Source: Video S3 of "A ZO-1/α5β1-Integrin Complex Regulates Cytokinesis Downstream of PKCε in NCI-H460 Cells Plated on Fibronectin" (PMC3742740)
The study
The authors use NCI-H460 cells, a human non-small cell lung cancer line, plated on fibronectin, to ask whether the tight junction protein ZO-1, the fibronectin receptor subunit α5-integrin and the kinase PKCε have a role in cell division. They silence individual proteins with siRNA and follow the cells by time-lapse or fixed-cell imaging.

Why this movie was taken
It is the control for a companion movie of cells silenced for α5-integrin. The cells here are control silenced (label 'Control sil.'). It is a single greyscale panel that looks like transmitted light, with no fluorescent marker mentioned; the exact contrast method is not stated. The paper's methods indicate a 20× objective, 37°C and 5% CO2 for this type of time-lapse. There are 10 frames; the printed clock is h:min and runs from 00:00 to 01:30, which fits the stated 1 frame per 10 min. No scale bar is visible.

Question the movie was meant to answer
How do control-silenced cells on fibronectin behave during division, in shape, number and position, over the time filmed?

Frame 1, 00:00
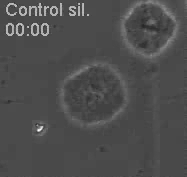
Two lung carcinoma cells sit on fibronectin, apart from each other, and at least one is already in mitosis. The upper cell has drawn in to a near-circular, blunt-cornered outline, and a dark bar crosses its middle, most likely the chromosomes gathered on a metaphase plate seen edge-on. If so, its spindle lies roughly parallel to the substrate, at right angles to the bar, and would separate the chromosomes to either side of it. The lower cell is broader with a fainter edge, so probably flatter. Its centre shows neither a plate nor a clear nuclear outline, only a whorl of pale and dark flecks, so it too may be in mitosis, with its chromosomes tilted or still gathering. Both rims are only modestly bright, so neither cell looks very tall, and the corners may be places still held by adhesion.

Adherent cells normally grip fibronectin through integrins such as α5β1, which link the matrix to actin. On entering mitosis they dismantle most focal adhesions, and cortical actomyosin and osmotic pressure round them up. In HeLa cells and fibroblasts, small remaining integrin sites and retraction fibres hold the cell in place and help orient the spindle (PMC9106588); after anaphase, a contractile ring cleaves the cell and the daughters respread, pulling on the matrix.

The study asks whether α5-integrin, ZO-1 and PKCε contribute to this sequence. Control siRNA should leave α5-integrin in place, so these cells provide the baseline for division timing, symmetry and daughter position.

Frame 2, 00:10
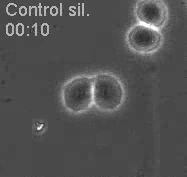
Both cells have gone through anaphase and begun to cleave within ten minutes, each now a pair of similarly sized, rounded daughters. Their combined footprints have shrunk by about a third and their rims have brightened strongly, so the cells have contracted into taller, rounder bodies as they divided. The upper cell cleaved along the line of its former dark bar, with one daughter on either side, which supports reading that bar as a metaphase plate. The lower cell must also have been close to anaphase at 00:00, its plate tilted or out of focus. In another control film from this study, these cells take only about five minutes from visible chromosome separation to a closed furrow.

Underneath, the spindle probably separated the chromatids while midzone signals activated RhoA at the equator, driving an actomyosin ring to constrict. The lower pair keeps the mother's length along the division axis but is much narrower across it. A bright cleft crosses it, yet its side notches are still shallow, so ingression is probably unfinished; in HeLa cells the furrow cuts in less from the attached side than from the free side (PMC4949487). In both pairs the daughters lie side by side on the fibronectin, so both divisions ran roughly parallel to the substrate, though in different directions. The daughters still touch, and abscission cannot be judged here.

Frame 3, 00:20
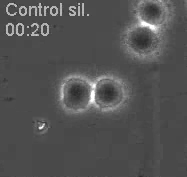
The lower pair is deepening its furrow while the upper pair, apparently slightly ahead, may be starting to respread. In the lower pair the notches between the daughters have deepened and each daughter is rounder. The actomyosin ring has presumably narrowed the connection towards an intercellular bridge, but the bright cleft hides it, so abscission still cannot be judged. In both pairs the sisters' dark centres have moved apart by about a fifth, so the two divisions are separating their cell bodies at a similar pace.

The upper daughters' sharp rims have given way to a broader, granular fringe, clearest on the side away from the sister; the lower pair's right-hand daughter shows a fainter version. This fits thin lamellae pushing out as Rac-driven actin assembly and new integrin adhesions replace mitotic cortical tension. A focus or height change could also soften the edge, so later outward growth must confirm it.

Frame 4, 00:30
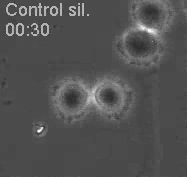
All four daughters are now respreading on the fibronectin, and the lower pair has caught up with the upper. Their granular skirts have grown outward and show dark-flecked margins, which makes true spreading likelier than the focus change I had allowed for. The flecks may be ruffles or small folds in the lamella.

Spreading is strongest away from the sister. In other dividing cells, actin assembly and adhesion resume first at the poles, while RhoA-driven contractility persists at the equator. Here new integrin contacts, probably including α5β1, could let each daughter pull outward. The lower daughters' centres have moved further apart, and their broad cleft has shrunk to a smaller, dimmer contact between tapering sides, as expected if an intercellular bridge is being drawn out.

The upper sisters keep a long bright cleft, so they remain closely apposed despite their earlier start, although their centres too have moved a little further apart. Cell bodies can therefore separate while the facing edges stay in contact. Abscission is not resolved in either pair.

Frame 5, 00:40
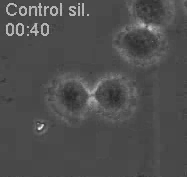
The daughters are now mainly flattening, as their cell bodies sink into the skirts laid down earlier. In the lower pair, the compact dark centres have become two to three times larger and more mottled and the right-hand daughter has lost its inner bright rim, while the outer margins have advanced only modestly. Mitotic cortical tension is probably still relaxing as integrin contacts with fibronectin mature. Nuclei are probably re-forming and decondensing inside, but this contrast does not show them.

The lower sisters now meet at a pinched waist with a small dark link across it, a plausible site for the intercellular bridge. Their centres have moved further apart, so the pair still seems to be pulling apart. In the upper pair the long bright cleft has dimmed and broken into two patches with a darker gap, which could be a bridge or simply flatter, closely apposed edges. The near daughter's centre has moved slightly further from this shared border, so its body is still drawing away from its sister while the edges stay together. Neither pair shows a severed link.

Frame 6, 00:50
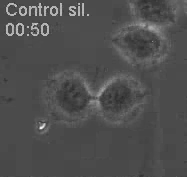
The lower sisters are drawing out the link between them while staying connected. What was a pinched waist is now a short dark strand between two separated cell bodies, which strengthens the intercellular-bridge reading. Most of the lengthening comes from the right-hand daughter shifting outward. Its far margin now tapers to a point directed away from its sister, so polarised protrusion and new integrin traction on fibronectin are probably pulling along the division axis. Inside the strand, bundled midzone microtubules and a midbody would be expected. Tiny dark spots there could fit, but they are at the limit of resolution. Abscission has not visibly happened.

Both lower daughters' centres are broader, paler and more mottled, so flattening continues.

In the upper pair, the nearer daughter has become lemon-shaped, with a point at one end roughly across its division axis. The two still abut along a bright border with a narrow dark break but no clear bridge, and neither has moved appreciably relative to the other. Here protrusion reshapes a daughter without pulling it away from its sister, unlike in the lower pair.

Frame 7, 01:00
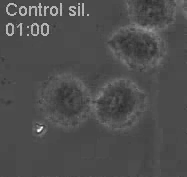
The lower sisters are now spreading around their whole perimeter, including the side facing each other, while their cell bodies keep moving apart. Their centres are now about twice as far apart as at 00:10, after a fairly steady separation. The left daughter has lost its taper toward the waist and gained a granular skirt there, and the right daughter's outer point has blunted into a rounder margin. Probably the equatorial cortex is relaxing as RhoA activity fades, so actin assembly and fibronectin adhesion are no longer confined to the poles. The inner margins now blur the strand. A faint dark link remains, so abscission could be near or done, but no break is visible.

The upper near daughter keeps its point and its mottled centre has broadened, consistent with continued flattening. Its border with its sister is dimmer but still shared, and the two sisters have hardly moved relative to each other, so this pair has stopped separating while the lower pair has not.

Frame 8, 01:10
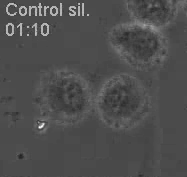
The lower sisters may now have separated: the dark link still faintly present at 01:00 is gone, and a narrow grey gap lies between two smooth, rounded inner margins. Their cell bodies have moved apart only slightly, at roughly a quarter of the earlier pace, so outward pulling has probably eased as the daughters spread on all sides. In HeLa cells pulling on the bridge delays abscission, and a drop in tension shortly precedes it (PMC9730121), which would fit. ESCRT-III could have cut the bridge beside the midbody, roughly an hour after furrowing, but a bridge thinned below this contrast or out of focus would look the same. Neither daughter visibly recoils, so abscission is likely but unproven.

Flattening continues in the lower daughters. The left one's centre has broadened and become more mottled, perhaps showing nuclear or organelle texture as the cell thins. The upper near daughter's point has blunted as a granular skirt fills in around it, but its body stays drawn out toward that end, so the long axis persists although the tip does not. The upper sisters still share a bright border, which suggests close contact but does not show whether they remain joined by a bridge.

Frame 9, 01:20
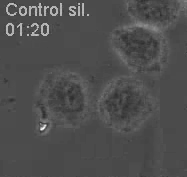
The lower sisters look more independent now. The gap between them has widened slightly beyond the shared drift, and no dark link has returned, which strengthens the case for separation. Neither shows an obvious recoil, and a very thin bridge could still escape this contrast, so abscission remains unproven.

The right lower daughter is again extending away from its sister: its rounded margin has become angular, with a broad skirt drawn toward an outer corner. Rac-driven protrusion and integrin traction on fibronectin are probably becoming polarised again. The left daughter keeps a paler oval with dark spots, already faintly visible at 01:10. Its persistence fits a re-formed nucleus with nucleoli, though organelles could look similar. A dark streak at its outer margin could be a ruffle or loose debris, since free dark particles also come and go.

The upper near daughter is also more angular, with a dark fleck, possibly a ruffle, at its free margin. Spreading has brought that margin close to the right lower daughter, so two cells from different mothers are becoming neighbours. It still shares a bright border with its sister, so this pair remains closely apposed.

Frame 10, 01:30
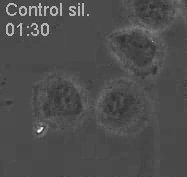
The daughters keep flattening, and the lower sisters have almost stopped separating: after allowing for the shared drift, their gap is about the same. No dark link has returned, but faint grey margins now reach into the gap, so separation remains likely while abscission is unproven.

The right daughter's outer corner has blunted again within a fainter skirt, so protrusion probably shifts around the edge without a stable front. The left daughter's skirt has advanced slightly outward. The streak at its margin has gone, as a transient ruffle or passing debris would. Its dark spots persist but the oval is less distinct, leaving the nuclear reading tentative.

The upper near daughter has a smoother centre, perhaps its nucleus, although image compression can also smooth it, and a wider skirt with a dark, ruffle-like arc along its free side. That skirt now nearly meets, and may touch, the right lower daughter. Its body still points toward the same end as at 00:50, so its axis has outlasted the blunting of its tip. Its border with its sister is dimmer, but the two still abut.

Over 90 minutes, both control cells each produced two similarly sized daughters that respread, one pair separating and the other staying together. α5-integrin's contribution can only be judged against the silenced cells.

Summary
Adherent cells round up for mitosis, separate their chromosomes, cleave with an actomyosin ring and respread, probably through integrins gripping fibronectin. At 00:00 the upper cell, near-circular but blunt-cornered, had a probable metaphase plate; the lower, broader cell showed none, though it was evidently in mitosis too. By 00:10 each had contracted its footprint by about a third and was cleaving into two similarly sized daughters lying side by side on the substrate. The lower waist went on narrowing to a strand at 00:50. Granular skirts appeared from 00:20 and widened by 00:30, mainly away from the sister, as expected if adhesion and Rac-driven actin assembly resume at the poles while the equator stays contractile. From 00:40 the cell bodies flattened. The lower sisters moved apart steadily until 01:00, joined at 00:50 by a dark strand, probably the intercellular bridge. By 01:00 they were spreading on their inner sides too; from 01:10 no link was visible and separation slowed sharply. The upper sisters flattened but still abutted at 01:30. Integrins, Rac and RhoA were not imaged.

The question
The movie answers clearly for these two cells, but only partly for control cells in general. Each cell went from one body to two similarly sized, rounded daughters (00:00 to 00:20), and the daughters then respread and flattened (00:20 to 01:30). Both pairs divided roughly parallel to the substrate, along different axes. The lower pair stretched a connection (00:50) and ended separated by a gap (01:10 to 01:30); the upper pair stayed in contact. No daughters visibly fused back together. In the companion α5-integrin-silenced film, by contrast, one cell cleaved into three bodies (00:10 to 00:20) and two of them rejoined (by about 00:50); that is a single cell. Time in mitosis, abscission and the far upper daughter's full outline, cropped by the field edge, remain unknown. Any general role of α5-integrin requires more cells.

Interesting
1. The pairs separated differently, but only later. Both pairs' cell bodies moved apart at similar rates until about 00:40; then the upper pair stalled, still abutting at 01:30, while the lower pair went on to 01:00. Cell-cell adhesion, crowding or weaker opposed traction could hold the upper sisters together; by 01:30 the near one had also almost met the right lower daughter. The difference is clear, its cause unknown. Test by tracking many pairs against local density, with traction-force microscopy and live E-cadherin or ZO-1.

2. Polarity differed between daughters. The right lower daughter formed an outer point at 00:50, lost it by 01:10, formed a corner again at 01:20 and lost it by 01:30. The near upper daughter's tip blunted by 01:10, yet its body stayed drawn toward the same end to 01:30. Protrusions may probe the matrix before a stable front forms, while contact with a sister may fix an axis. Confidence is moderate, given 10-minute sampling. Test with faster imaging of a Rac sensor and paxillin.

3. The lower link vanished (01:00 to 01:10) just as the inner margins spread and separation fell to about a quarter of its earlier pace. In HeLa cells a drop in bridge tension shortly precedes abscission (PMC9730121), so all-round spreading could ease the pull and permit the cut, or simply hide or thin the bridge. Confidence is low. Test with live tubulin and CHMP4B, and by checking whether cytoplasmic dye still passes between sisters.

